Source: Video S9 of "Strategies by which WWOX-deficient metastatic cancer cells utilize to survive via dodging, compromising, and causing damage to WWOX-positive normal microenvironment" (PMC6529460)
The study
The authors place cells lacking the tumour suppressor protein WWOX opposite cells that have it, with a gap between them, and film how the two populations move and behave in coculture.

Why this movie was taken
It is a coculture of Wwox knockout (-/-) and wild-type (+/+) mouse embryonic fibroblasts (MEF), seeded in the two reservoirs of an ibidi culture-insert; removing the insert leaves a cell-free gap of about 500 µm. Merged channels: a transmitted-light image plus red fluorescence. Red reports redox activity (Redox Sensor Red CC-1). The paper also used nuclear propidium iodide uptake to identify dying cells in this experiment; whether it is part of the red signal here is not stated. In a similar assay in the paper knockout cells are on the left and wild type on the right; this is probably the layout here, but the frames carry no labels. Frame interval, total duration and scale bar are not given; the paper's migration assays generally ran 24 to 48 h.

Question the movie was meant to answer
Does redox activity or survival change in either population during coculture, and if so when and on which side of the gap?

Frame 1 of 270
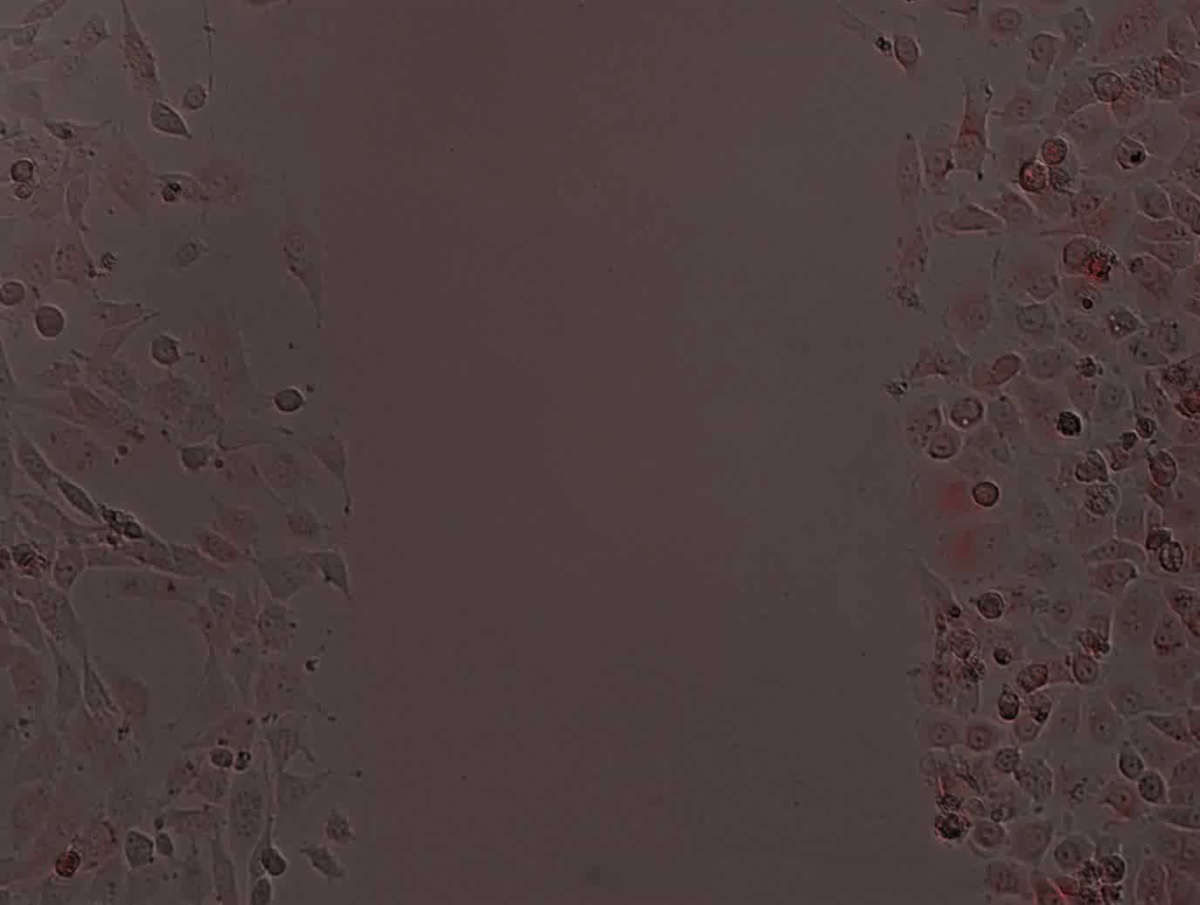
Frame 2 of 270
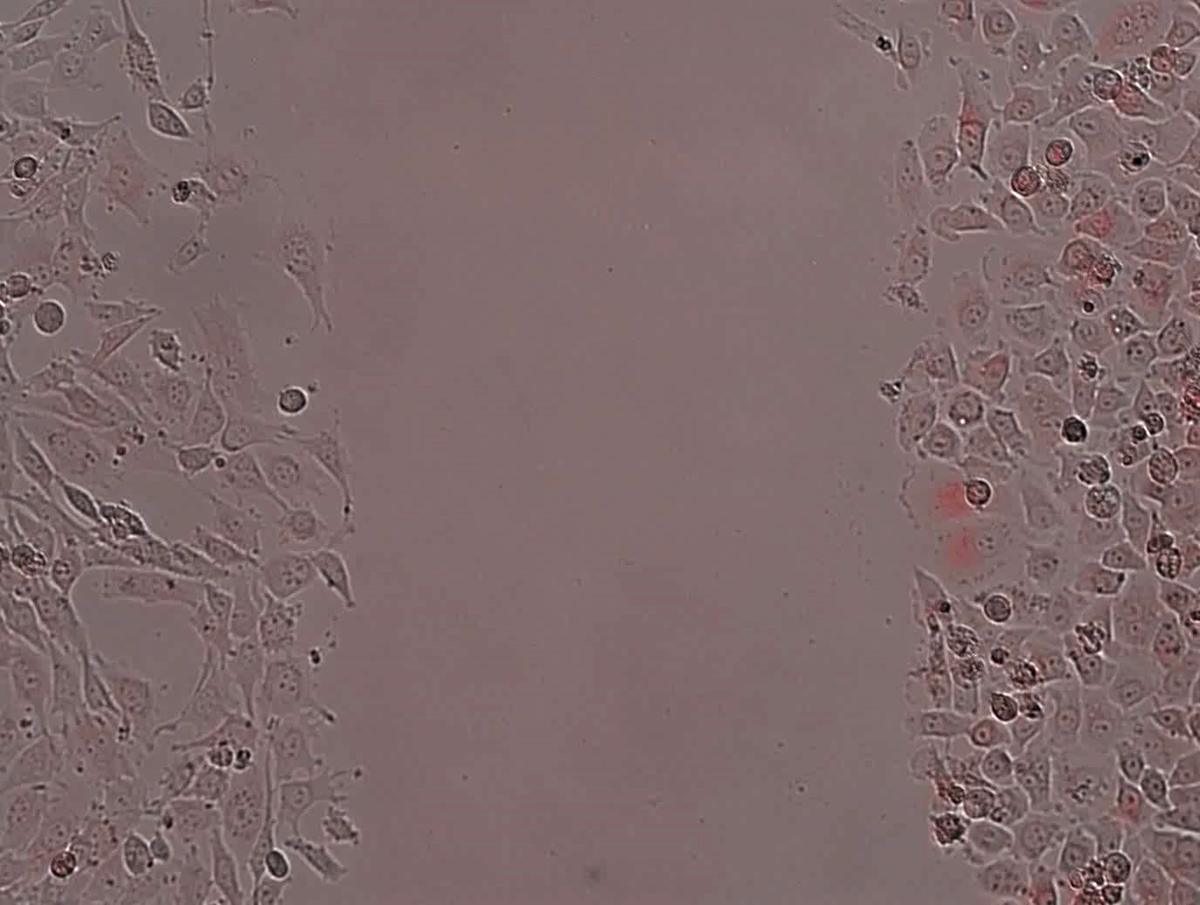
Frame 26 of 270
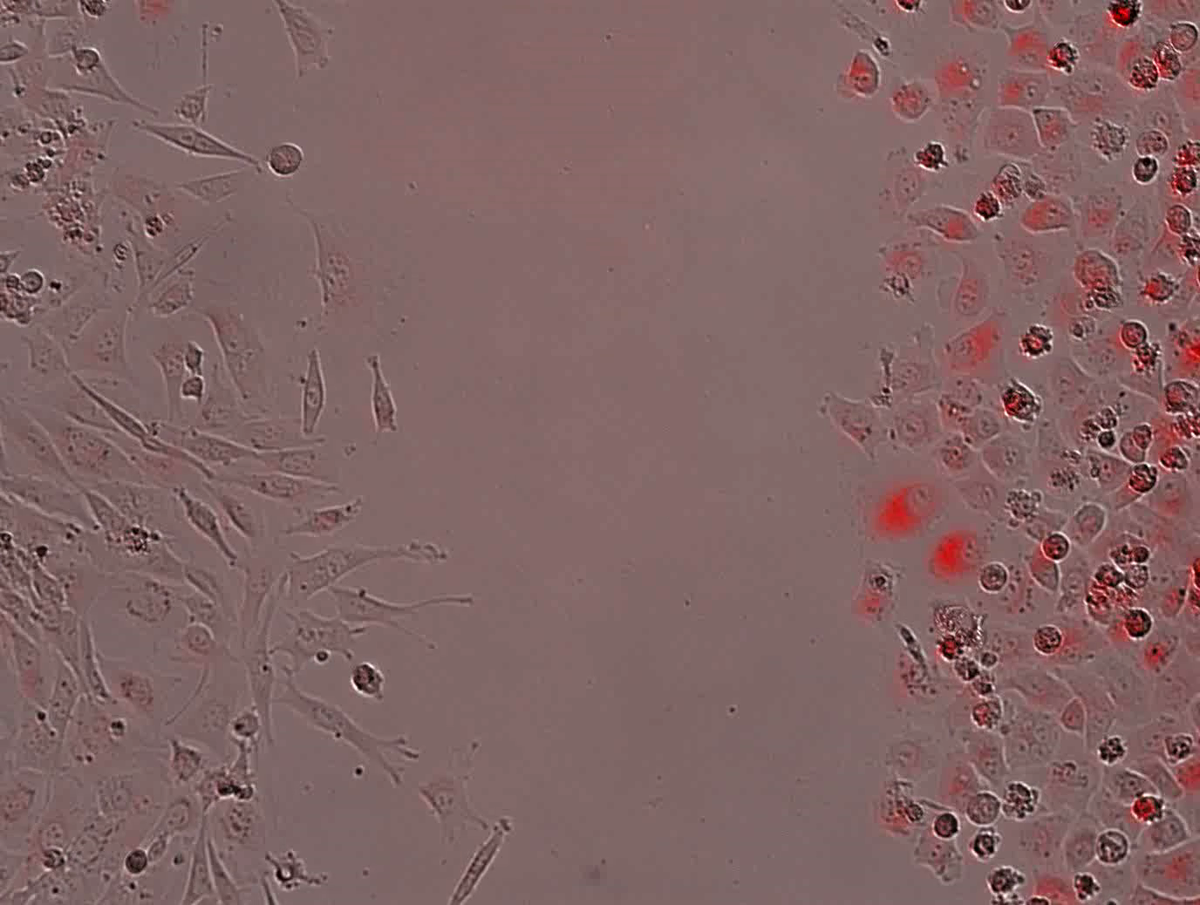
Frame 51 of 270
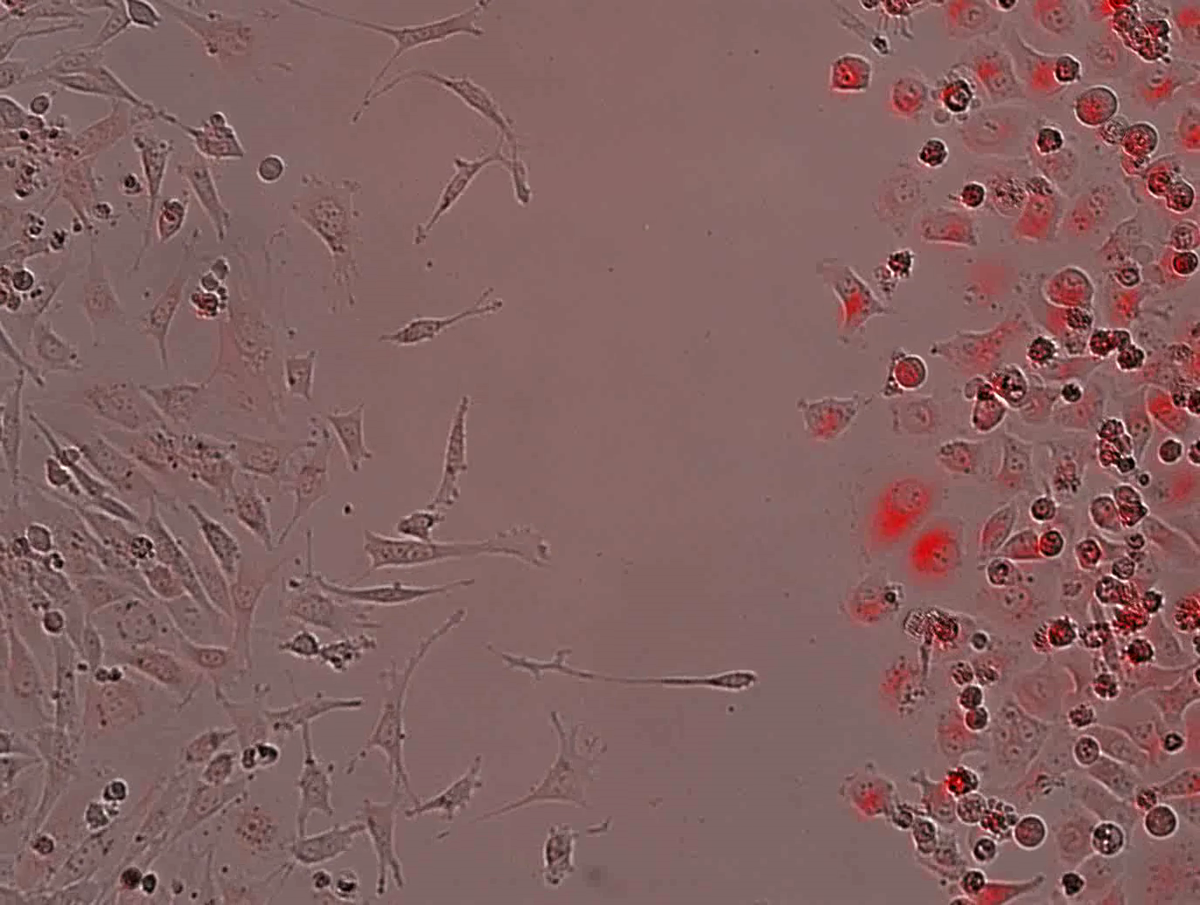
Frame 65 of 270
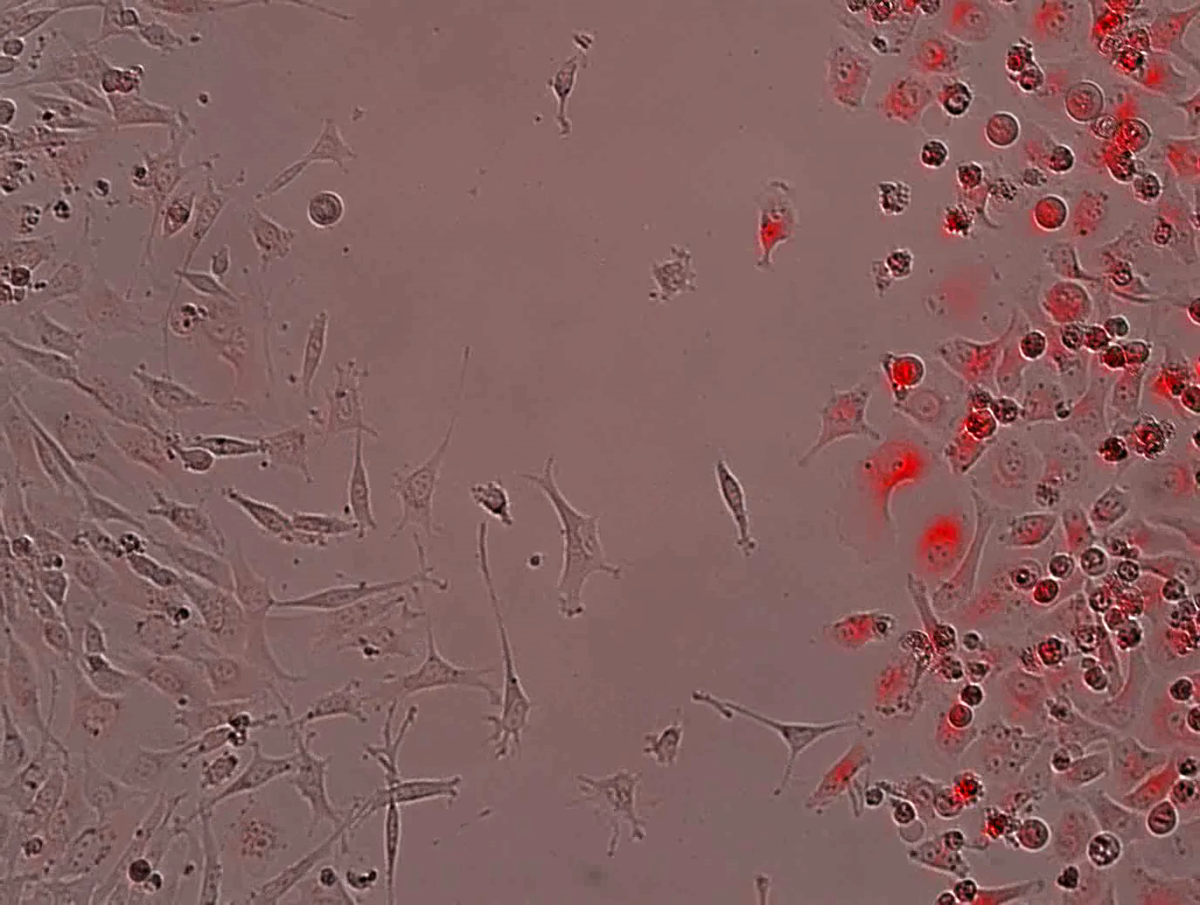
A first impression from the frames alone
One-sided rise in redox signal before the populations touch. Seen: wild-type signal climbs steeply by about frame 8 to 26, while most knockout cells in the same medium stay dim. First visible contact is only about frame 65. Inference: touch is not needed, which leaves a diffusible cue from knockout cells, an intrinsic wild-type difference, or faster dye loading. The rise appears across the layer rather than as a wave from the gap edge, which weakly favours a well-mixed cue or an intrinsic cause over a steep local gradient.

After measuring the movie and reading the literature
Early red rise probably reflects dye, not neighbours
Wild-type cells facing WWOX-knockout cells redden before the two groups touch, but in the paper's one control movie wild-type cells facing wild-type cells redden by a similar average amount in the first ten frames while the medium briefly glows, so the early rise does not by itself show a signal from knockout cells.

What cannot be tested comes first. These movies contain no plateau-loaded dye, conditioned medium, swapped sides or knockout-only field, and one movie per condition, so the cause of the red rise remains inferred.

What is seen: wild-type cells, across a gap from WWOX-knockout cells, turn red before the populations touch, and the knockout layer stays dim. The wild-type layer rises above the gap medium from 2.0 at frame 2 to 12.4 at frame 10 and 23.4 at frame 51; 12 of 12 strips rise, as do 97% of 37 tracked blobs by frame 10. It does not start at the gap edge.

Does this need knockout neighbours? In the paper's one control, wild type faces wild type. One layer starts bright and the other without detectable red cells. Over frames 2-10 the unstained layer gains 11.1 (95% interval 9.6-12.7) against 10.5 (8.8-12.3) facing knockout cells. Meanwhile the empty medium brightens from the bright side to the dark side and fades, and the bright layer loses signal. A smaller medium pulse accompanies the rise facing knockout cells. The simplest reading is dye leaving, crossing and loading cells; the medium's fluorescence was not identified.

Evidence against that reading: the brightest pixels gain more facing knockout cells (99th percentile +64 against +40; 95th +32 against +24, intervals overlapping), the medium pulse there is smaller, and the dim knockout layer shares the same medium. After frame 10 the layer facing knockout cells gains another 10.8, the control 3.2. Fig. 6b, on its own scale, draws the control rise smaller than the rise facing knockout cells (about 60 against 100), and shows an early knockout spike I did not see. Genotype, density, unequal staining, dying round cells and a true knockout cue all remain possible for these differences. Starting dye and display scale are unmatched.

The source paper reports and plots the effect, credits knockout cells, and says the control shows no increase, although its own control trace climbs from near zero. Figs. S8 and S9 show the coculture in transmitted light only. The nearest follow-up, PMC8211909, repeats the claim, reports that a WWOX peptide abolishes it, and mentions non-specific dye uptake at time zero. Methods do not describe dye loading or washing.

Verdict: the observation is confirmed and already published. 'Touch is not needed' is supported. Among the first reader's alternatives, dye loading is the best-supported for the early layer average, at about 0.6; uniformity across the layer does not favour a cue. What is left as new is a caution about one published control.

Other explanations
A. Diffusible knockout cue (authors' view). For: larger bright-tail gain early and larger mean gain later; before contact; WWOX7-11 pretreatment reported to abolish the rise (PMC8211909). Against: similar early mean gain with a wild-type partner. About 0.15 as main cause early; about 0.3 for the late excess.
B. Intrinsic wild-type/knockout difference in dye oxidation or retention. For: knockout layer dim in the same medium. Against: a wild-type layer starts with no signal in S12, so staining history can outweigh genotype; published Wwox MEF oxidant data point both ways. About 0.15 as main cause early; likely contributes to the side difference.
C. Rounded, dying cells dominate. For: many of the brightest objects are rounded or granular, which could explain the bright-tail excess. Against: flat cells, including two bright ones present from frame 1, also brighten by frame 8. Not counted by cell type. About 0.07 early, larger later.
D. Gain, focus or illumination. For: frame 1 dark, background shifts. Against: rise is net of gap while the left layer stays flat. About 0.03.

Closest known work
Nearest: PMC6529460 (source, opened): reports and plots the same rise, credits knockout cells and says controls show none.
PMC8211909 (opened at matching passages, figures not seen): same group and assay, >5-fold rise from 500 µm, abolished by WWOX7-11, and 'Non-specific uptake of CC-1 by cells was shown at time zero'.
PMC12897155 (opened at matching passages): starvation raises ROS in Wwox+/+ and -/- MEF, more in +/+ per abstract; no difference in freshly isolated cells; DCF probe.
PMC10613160 (opened at matching passages): ROS overproduction with WWOX loss, opposite direction.
PMC3488292 (abstract only): contact-dependent bystander response.
Left as new: only the quantitative comparison of the early rise with the control and with the medium pulse.

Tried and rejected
Gap-edge wave: not found, although the S12 medium front was visible. Saturation: negligible. Global gain: rejected net of gap. S13: no red channel. Exact match of early rises: holds for the layer mean across regions, fails for p99 and leans apart at p95, so narrowed. Long single-cell tracks: attrition too high. Dye-kinetics searches: nothing on CC-1 loading.

